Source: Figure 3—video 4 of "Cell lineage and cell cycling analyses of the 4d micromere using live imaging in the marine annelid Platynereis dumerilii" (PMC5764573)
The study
The authors film living embryos and larvae of a marine annelid by confocal microscopy, trace cells descended from one embryonic cell, the 4d micromere, and follow their cell cycles with a fluorescent reporter.

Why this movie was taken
To follow the putative primordial germ cells (pPGCs), four small cells from the 4d lineage, in an otherwise untreated embryo (Sample A). mRNAs for HistoneH2A-mCherry (nuclei), mVenus-Cdt1(aa1-147) (nuclear cell cycle reporter) and EGFP-caax (membranes) were injected into the D quadrant at the four-cell stage, so the rest of the embryo is unlabelled and dark. All fluorescence is shown in grey. Pink spots are software markers placed on the pPGC nuclei in Imaris. This is a single-panel 3D reconstruction in lateral view, posterior right, dorsal up; only part of the embryo's depth (60–70 µm) was imaged. Imaging began at 8 h post-fertilization, one stack every 10 min for about 12 h; the clock shows elapsed h:min:s. Scale bar 20 µm.

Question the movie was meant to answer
Where are the pPGCs over time, relative to each other and to the embryo's surface?

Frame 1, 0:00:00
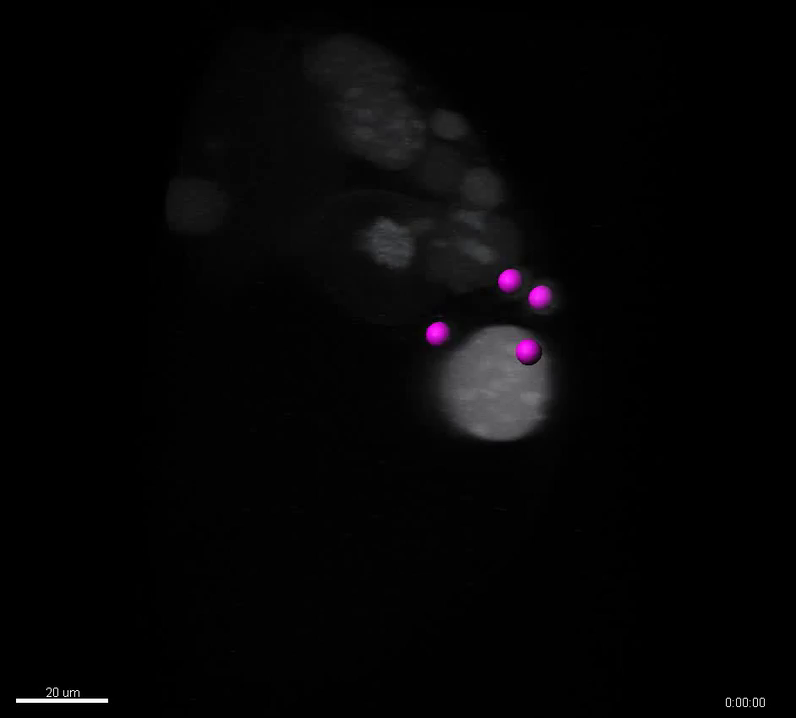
The four putative primordial germ cells (pPGCs) are already present as small, separate cells at the posterior of this annelid embryo. In other work on *Platynereis*, 4d divides into left and right precursors, each budding off two tiny pPGCs that lie at the rim of the closing blastopore and stop replicating DNA (PMC3348064), while the large precursors continue making mesoderm. HistoneH2A-mCherry marks chromatin, EGFP-caax membranes, and the Cdt1 reporter cell cycle state, since Cdt1 is generally degraded during S phase. With the signals merged in grey, brightness alone cannot assign a phase. The experiment asks where these cells go as the embryo reorganises around them.

At 8 h post-fertilization the pPGCs are dispersed. Two lie about 8 µm apart near the posterior surface, a third overlaps a nucleus about 24 µm across, and the fourth sits roughly 20 µm further anterior. These are projected distances: the posterior view of the same recording shows the four also spread about 50 µm from left to right, along this movie's line of sight. The large, evenly filled nucleus belongs to 4D, the yolky D-quadrant macromere, as the authors' labelled version shows.

Neighbouring cells are cycling. A large round cell dorsal and anterior, on the flank nearest the viewer, holds condensed, ragged-edged chromatin and is in mitosis. Just posterior to it, a faint round nucleus carrying a few compact spots is in interphase; it matches the left mesodermal precursor, sister to two of the pPGCs. The smoother, rounder nuclei dorsally are also in interphase and probably ectodermal.

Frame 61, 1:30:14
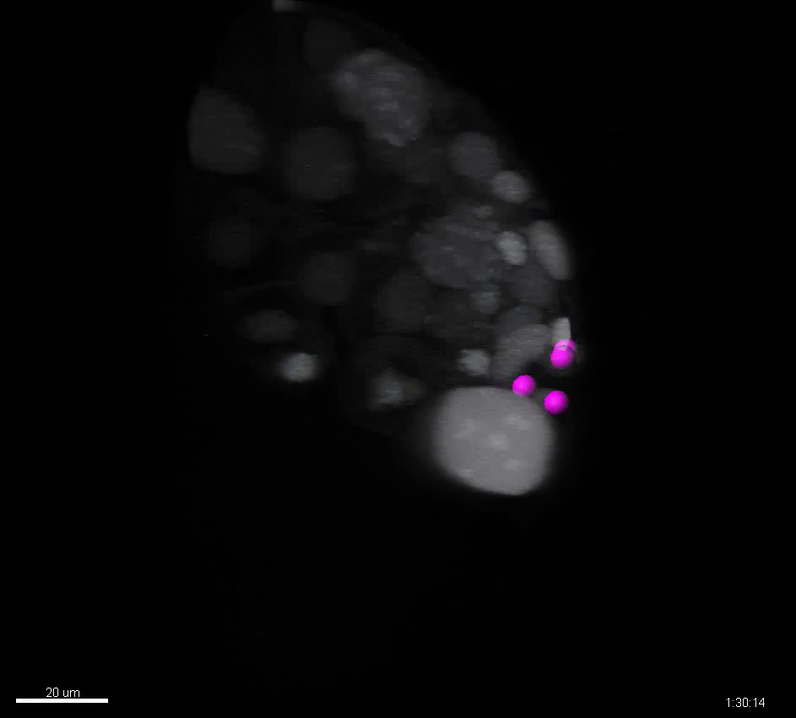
The four pPGCs draw together, then shift ventrally as a group while the cells around them keep dividing. Their greatest projected separation falls from about 23 to 12 µm. Most of the rearrangement comes within the first 15 minutes, when the outlying anterior cell moves roughly 10 µm posteriorly and the cells settle into two loose pairs: one at the posterior surface, the other just above the large 4D nucleus. The posterior view of the same recording confirms this, the left-right spread falling from about 50 to 38 µm in that step. The spotted nucleus of the neighbouring mesodermal precursor vanishes by 0:10 and a spotted nucleus is back by 0:20, so its division coincides with the gathering and may help to reposition the pPGCs.

The pPGCs rise about 7 µm dorsally by 0:25, then descend about 20 µm. After about 30 minutes the 4D nucleus descends too, ending some 12 µm more ventral than it began, close to the pPGCs' net shift. The pPGCs are therefore probably being carried by tissue movement, perhaps the spreading of the micromere cap over the macromeres by epiboly, rather than crawling, though whole-embryo drift could contribute.

Dorsal and anterior to them, another large cell condenses its chromatin at about 45 minutes and gives way to what look like two daughter nuclei by an hour, and the posterior fills with nuclei. The macromere nucleus stays undivided, and the four tracked pPGCs show no division.

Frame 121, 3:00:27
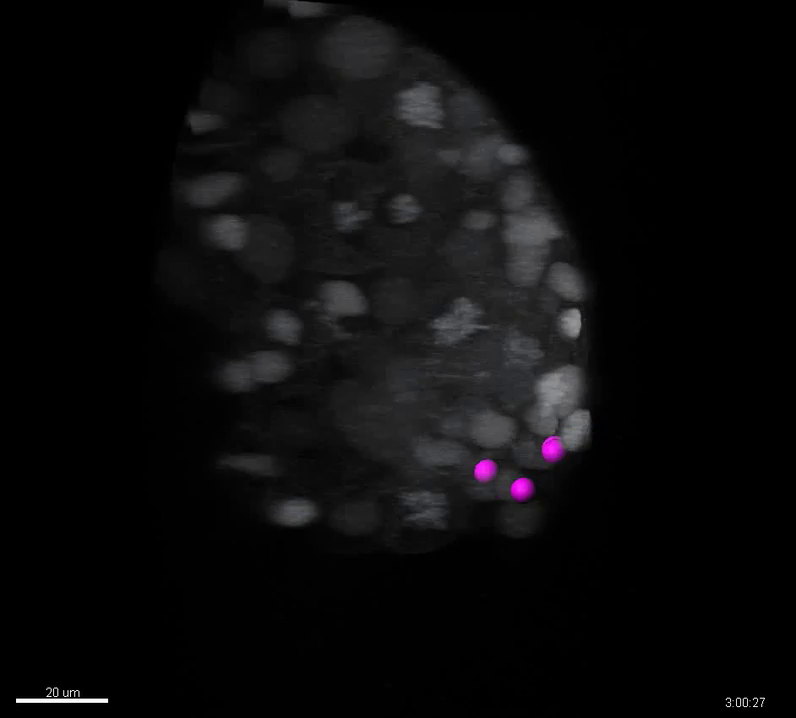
The 4D macromere enters mitosis. Its huge nucleus flattens by 1:44, then is gone by 2:00, when faint signal fills the surrounding wedge of cytoplasm and ragged chromatin lies just below the pPGCs. This is nuclear envelope breakdown, which releases unbound reporter into the cytoplasm, and the posterior view of the same recording shows a chromatin plate in the middle of that cell. By 2:24 a smaller nucleus, about 14 µm across, has formed at the site; I cannot trace its sister. So the macromere is still able to divide.

The four pPGCs hold still until 1:44, then move about 20 µm ventrally and slightly anteriorly. The first 9 µm comes in one step, in which the 4D nucleus shifts by a similar amount in the same direction, so the pPGCs are probably being carried, partly by movement of the whole embryo. The rest is gradual and slowest around 2:15–2:30. From the side they keep two loose pairs (two overlap at 3:00) and span about 15 µm throughout, but this hides the main change: in the posterior view their left-right spread roughly halves, from about 35 to 18 µm, nearly all after 4D rounds up. Removal of the bulky nucleus between them may let the two sides close, although converging flank tissue would do the same. The ventral pair ends beneath the posterior surface, with another nucleus ventral to it.

Around them many cells condense chromatin together near 2:46, and nuclei become smaller and more numerous.

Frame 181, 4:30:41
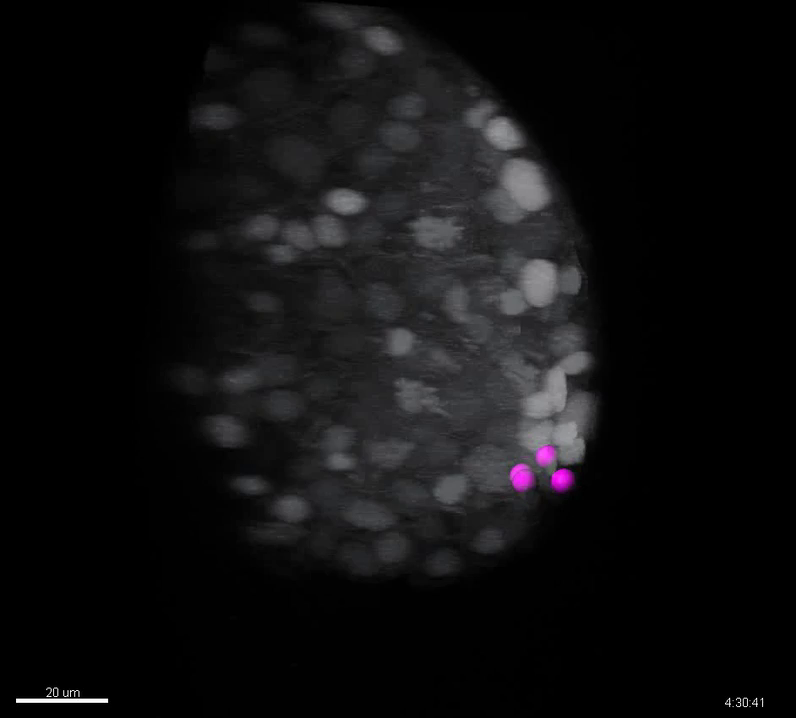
The pPGCs stop descending and line up across the embryo, which makes them look like a compact cluster from the side. Their projected span falls from about 15 to 9 µm, mostly by 4:00, while the group's centre moves only about 3 µm. The posterior view of the same recording shows a loose left-right row with one cell just dorsal to it, still 16–19 µm wide, so the true span stays close to 20 µm. The most anterior cell moves posteriorly beside its neighbour, where the two overlap in projection. The posterior pair instead separates slightly, one cell ending near the projected posterior edge. Such unequal movements rule out whole-embryo drift alone; converging neighbours, active migration or rotation of the group could all contribute.

The surrounding tissue keeps proliferating: a large faint nucleus anterior to the pPGCs gives way to ragged, condensed chromatin by 3:31, probably as its cell enters mitosis, and two compact nuclei near the pPGCs at 3:45 look like new daughters. More small nuclei now line the ventral side, whose margin extends about 5 µm, and strongly labelled nuclei crowd just dorsal to the pPGCs. The four tracked pPGCs show no division, consistent with quiescence, though their markers hide the chromatin.

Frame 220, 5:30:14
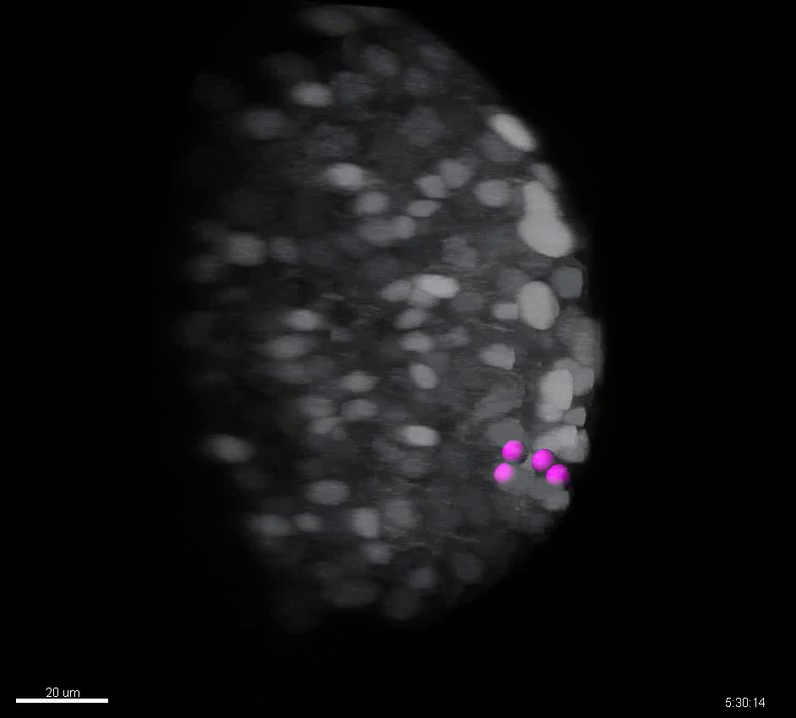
The four pPGCs stay grouped near the posterior surface but do not hold fixed positions. The overlapping anterior two change their relative positions by 5:10, then open to about 5 µm apart by 5:30, while the posterior two close to a similar spacing. The projected span widens from about 9 to 12 µm, yet the left-right spread, seen in the posterior view of the same recording, stays at 16–19 µm. The cells therefore shuffle within a group of nearly constant size.

Most displacement comes after 5:19: the pPGCs shift about 2 µm anteriorly and slightly dorsally, while large, strongly labelled nuclei along the dorsal posterior margin move 5–10 µm ventrally and the ventral margin extends. Uniform drift cannot explain these opposed movements; spreading surface tissue probably contributes, as could rotation. Other nuclei now lie beside and ventral to the pPGCs, so neighbours may be enclosing them, though depth is hidden.

Proliferation continues. Two ragged chromatin masses disappear by 4:50, compact nuclei occupy the area around the ventral one, and other cells condense chromatin by 5:10. Smaller, oval nuclei then crowd the interior, while the tracked pPGCs remain four.

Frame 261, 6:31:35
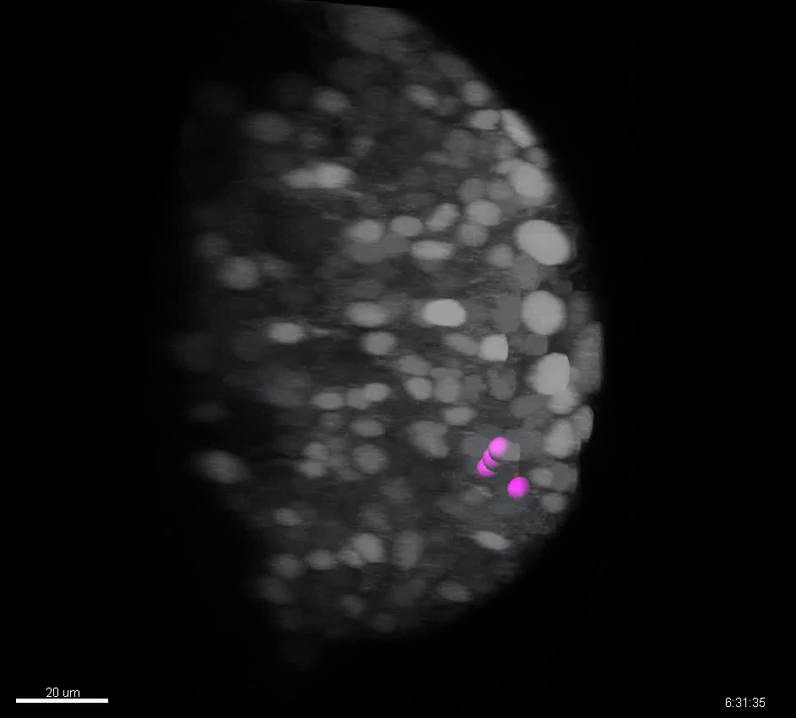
The four pPGCs now leave the posterior edge and end up deeper in projection, while other cells occupy the space behind them. The group's centre moves about 7 µm anteriorly, with almost no net ventral change. The most posterior cell begins roughly 3 µm from the posterior outline and ends about 13 µm inside it, with several nuclei between. Large posterior nuclei barely shift anteriorly, so whole-embryo drift cannot explain this. The result strengthens the case for enclosure by neighbours, although active migration could contribute. The timing fits other work on *Platynereis*, in which mesodermal 4d descendants at the blastopore sink beneath the ectoderm between about 14 and 15 h post-fertilization through epibolic gastrulation (PMC4008618); this interval covers about 13.5 to 14.5 h.

The inward movement shows in two main steps, one seen at 6:01 and one at 6:31, when the cells rearrange sharply, leaving three overlapping in a row and one more posterior and ventral. The first may really be gradual, because the same image is shown for the 20 minutes before it. In the posterior view of the same recording the group keeps its left-right width of about 16 µm, so it goes in as a unit.

Just dorsal and anterior to the pPGCs, a ragged chromatin mass gives way to two by 5:50 and smooth nuclei by about 6:00, suggesting a division. The large dorsal posterior nuclei separate but stay undivided, and the tracked pPGCs remain four.

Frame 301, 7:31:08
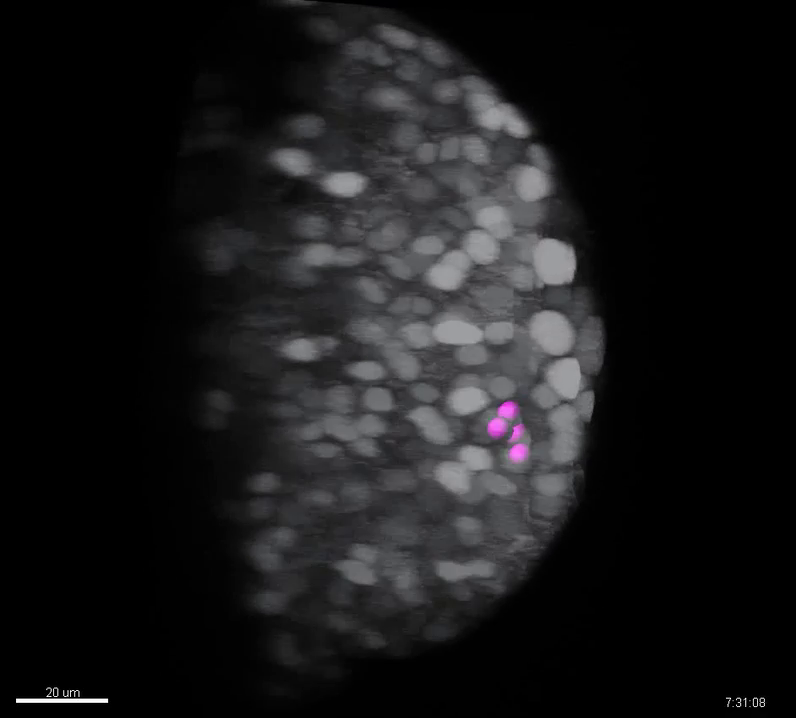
The four pPGCs stay inside the posterior tissue but reverse their course. Their centre moves about 7 µm dorsally and 2–3 µm posteriorly, undoing part of the earlier ventral and anterior shift without returning them to the projected edge. Nuclei still separate them from that edge, with the most posterior cell about 14 µm inside it, so their internal position appears stable, though depth is hidden.

The dorsal movement is fastest between 6:51 and 7:00, then slows. A compact, strongly labelled nucleus just dorsal to the group moves ventrally over the same step, and two large posterior nuclei end about 4 µm more ventral. These opposed movements again argue against simple drift. Surface cells may be spreading ventrally while deeper tissue moves the other way, but active migration or rotation could contribute.

The pPGCs also exchange neighbours: the row of three opens into a loose group by 6:51, then regroups after 7:20, with the span still 9–10 µm. The four tracked cells show no division.

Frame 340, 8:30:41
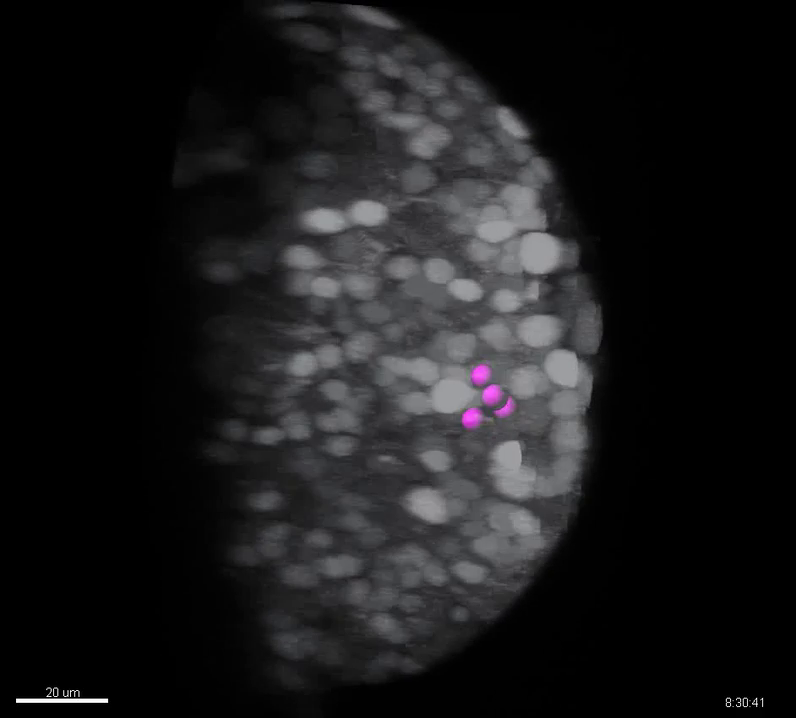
The four pPGCs keep moving dorsally and now lie deeper inside the posterior tissue. Their centre shifts about 7 µm dorsally and 5 µm anteriorly, so the most posterior cell ends roughly 19 µm from the projected edge, against 14 µm an hour earlier. The large posterior nuclei move only 2–3 µm, and labelled nuclei just ventral to the group travel about 6 µm ventrally. This again favours tissues sliding past each other, with active migration or rotation as alternatives.

The dorsal shift comes in two bursts, one seen at 7:40 and one after 8:20, each about 3 µm. Between them the group stays nearly level for some 40 minutes while its members still change places, so local rearrangement and travel of the group are separable. A strongly labelled neighbouring nucleus partly covers one marker at 7:40 and 8:01, showing that other cells can lie over the pPGCs in depth, as enclosure would predict.

The pPGCs change arrangement but still span about 10 µm from the side and about 13–15 µm from left to right in the posterior view of the same recording, which suggests a loose association. The four tracked cells show no division.

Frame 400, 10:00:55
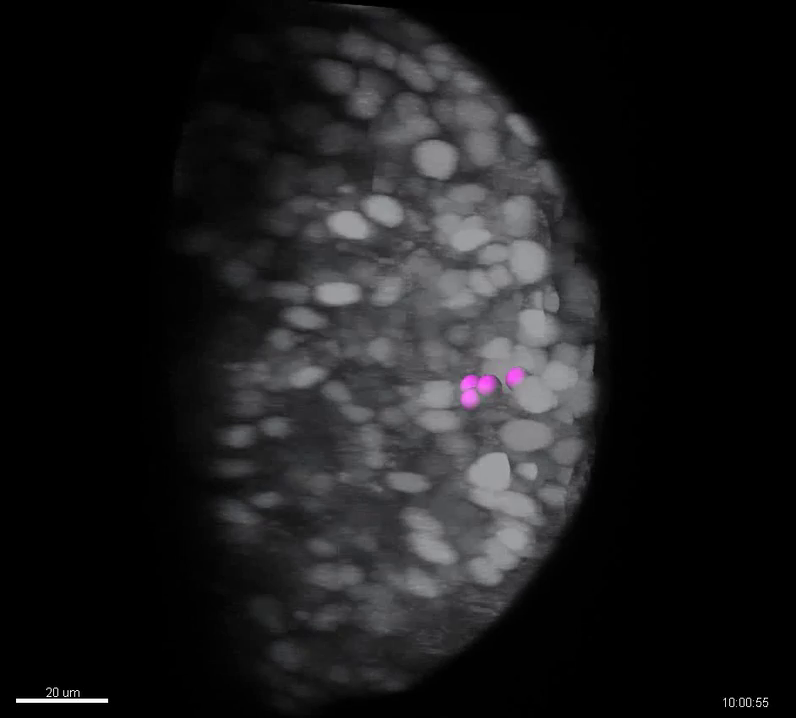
The four pPGCs largely stop migrating dorsally and stay inside the posterior tissue while changing neighbours. Their centre rises about 3 µm, nearly all by 8:45, then holds that level. They drift 4–5 µm anteriorly until 9:30 and return by 10:00, so the net anterior shift is near zero. The most posterior cell follows this excursion, reaching about 26 µm from the projected edge near 9:30 before ending 17–19 µm inside it, about where it began.

The cells string out by 9:44, then regroup: three now lie within about 5 µm and the fourth sits some 6 µm posterior. In the posterior view of the same recording they hold a loose diamond 10–17 µm wide with other nuclei wedged between them. They therefore probably have no fixed contacts yet, although rotation could add to the changes.

Neighbouring tissue probably contributes. A strongly labelled nucleus beside the group at 9:15 appears to move over 10 µm ventrally, and a nucleus overlies the anterior pPGC at 8:45 and again at 9:44, supporting enclosure.

A large, smooth nucleus becomes prominent dorsally, by growing or entering view. I see no clear mitotic chromatin, and the tracked pPGCs remain four.

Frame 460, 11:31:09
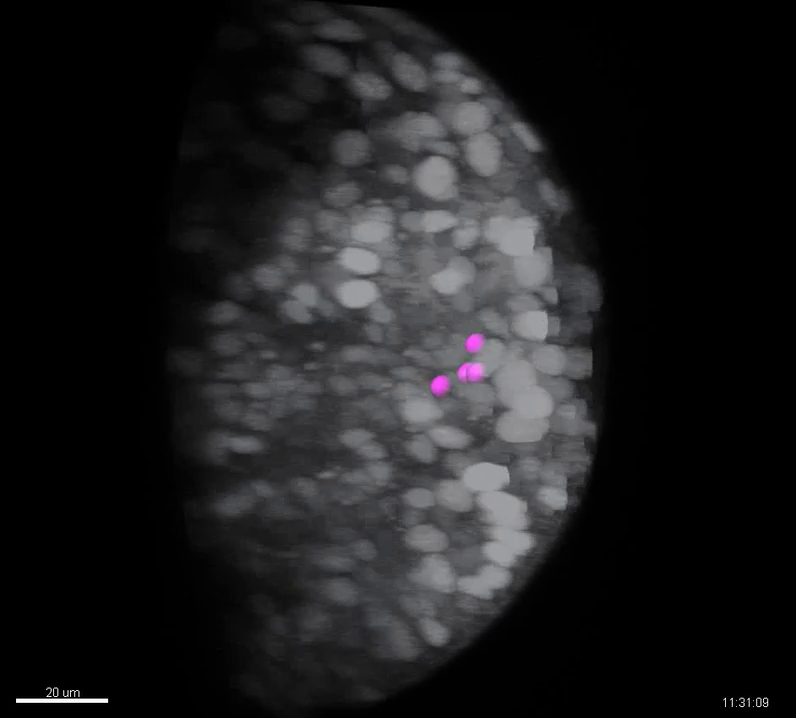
The four pPGCs move deeper into the posterior tissue, then settle. Their centre shifts about 5 µm anteriorly and 4 µm dorsally, so the earlier dorsal pause was temporary. The most posterior marker now lies roughly 26 µm from the projected edge, against 17 µm before; some posterior nuclei look cut off straight, so edge distances are approximate.

The posterior pPGC appears to rejoin the others within 15 minutes. One cell then separates dorsally by 10:46 and another trails anteriorly, leaving two overlapping between them. This arrangement hardly changes after 11:00, perhaps because contacts or surrounding tissue are stabilising, and still spans about 12 µm.

The large posterior nuclei stay nearly in place while a prominent round dorsal nucleus moves about 4 µm ventrally, so uniform drift cannot explain the shift. Tissue folding, active migration or rotation could. Labelled tissue veils first the dorsal pPGC, then one of the middle pair, again supporting enclosure. The tracked pPGCs remain four, with no visible division.

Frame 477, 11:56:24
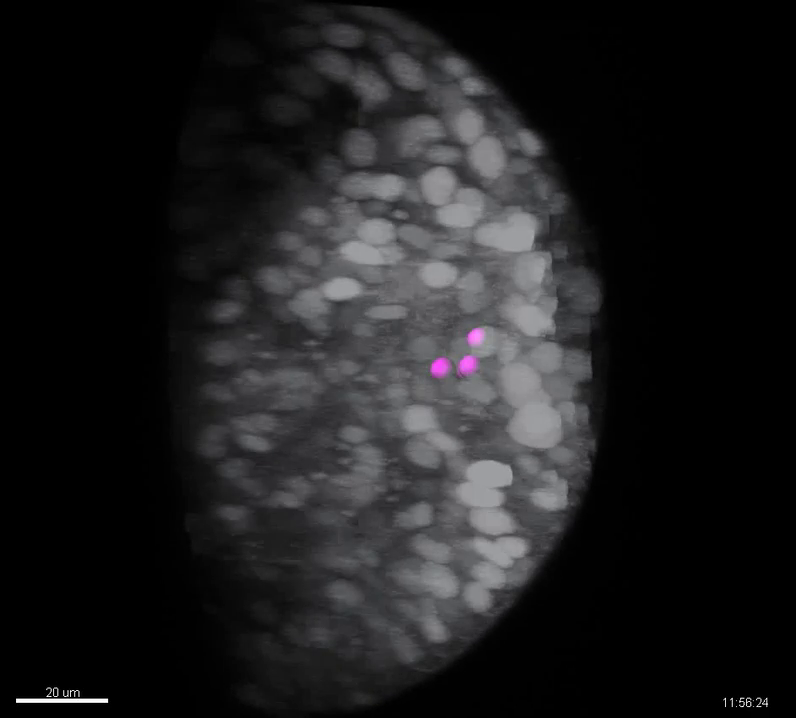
The four pPGCs remain a loose group inside the posterior tissue. Their centre moves about 2 µm dorsally with almost no anterior or posterior shift, and the most posterior cell stays roughly 26 µm from the projected edge. The anterior cell rises nearly 4 µm, mainly after 11:43, against about 1.5 µm for the others, reducing the span from about 12 to 10 µm. One of the middle pair is now almost hidden behind its partner, so four cells still remain and none visibly divides. The posterior view of the same recording keeps all four separate, about 13 µm across, so the overlap is only an alignment along the line of sight.

Dorsal and anterior to them, an oval nucleus becomes a thin bar about 8 µm long by about 11:50. Its edge is smooth, unlike the ragged chromatin of dividing cells earlier, so a flattened or turned nucleus is more likely than a metaphase plate.

Over 12 hours the pPGCs have gone from scattered and superficial to grouped and apparently internal, while their neighbours proliferated. That favours tissue movement enclosing quiescent cells, but does not exclude active migration.

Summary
In *Platynereis*, 4d's descendants bud off four small pPGCs, known from other work to stop replicating DNA (PMC3348064), while sister precursors make mesoderm. Here the four tracked pPGCs start scattered at the posterior (0:00), spanning about 23 µm from the side. They draw together within 15 minutes, forming two loose pairs as the neighbouring mesodermal precursor divides, and end about 34 µm more ventral by 4:30. They share part of this descent with the 4D macromere nucleus, so it is probably largely passive carriage by spreading surface tissue or embryo movement.

Between 5:30 and 6:31 the pPGCs leave the edge, and other cells occupy the space behind them, around the time when mesodermal 4d descendants are known to sink in at the blastopore (PMC4008618). They then reverse, rising about 23 µm dorsally and moving 7–8 µm further anteriorly by 11:56, while some neighbouring nuclei move ventrally. Tissues sliding past one another would explain this, but active migration could contribute.

Throughout, surrounding cells proliferate into many smaller nuclei. The four tracked pPGCs show no division, although the markers hide their chromatin, so quiescence itself is not demonstrated.

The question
The movie answers this partly. From the side, the pPGCs go from scattered (0:00) to a group spanning 9–10 µm at 4:30 and still about 10 µm at 11:56. This view hides most of the gathering, which runs from left to right. Combined with the posterior view of the same recording, the true span falls from about 54 µm to about 35 µm within the first hour, 20 µm by 3:15 and about 14 µm at the end. The 4:30 cluster is really a left-right row, still 16–19 µm wide. Within the group the cells repeatedly change arrangement, as 6:31 and 10:00 show.

Relative to the projected posterior edge, the hindmost pPGC lies about 3–4 µm away at 4:30, 13 µm at 6:31, 17–19 µm at 10:00 after a brief excursion to 26 µm, and 26 µm at 11:56. The pPGCs therefore appear to start near the surface and become internal from about 6 h of recording. Cover along the line of sight stays uncertain: unlabelled tissue hides much of the early outline, and some posterior nuclei look cut off. Slicing through the reconstruction with all cells labelled would settle this.

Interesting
1. The pPGCs reverse from ventral to dorsal travel after 6:31, while some neighbours move ventrally. Internal tissue may slide beneath spreading ectoderm. I am confident of the reversal, less so of its cause. Tracking pPGCs and labelled neighbours in 3D, then blocking pPGC protrusions or surface-cell contractility separately, would distinguish carriage from migration.

2. The huge ventral nucleus, labelled 4D in the authors' annotated version, breaks down by 2:00 as signal fills its cytoplasm and a chromatin plate appears. A smaller nucleus is back by 2:24. The pPGCs' left-right spread then halves by about 3:05. I am confident of the mitosis, but a causal link is a guess. Laser ablation or cell cycle arrest of 4D would test whether its division lets the pPGCs converge.

3. Large, smooth nuclei persist along the posterior margin without visible division while smaller nuclei multiply elsewhere. In the two-channel version of this recording they are rich in mVenus-Cdt1 and border the future anus, so they may be in prolonged G1 or leaving the cycle to differentiate. This is tentative, since I cannot trace every nucleus. EdU pulses and lineage tracing would help.

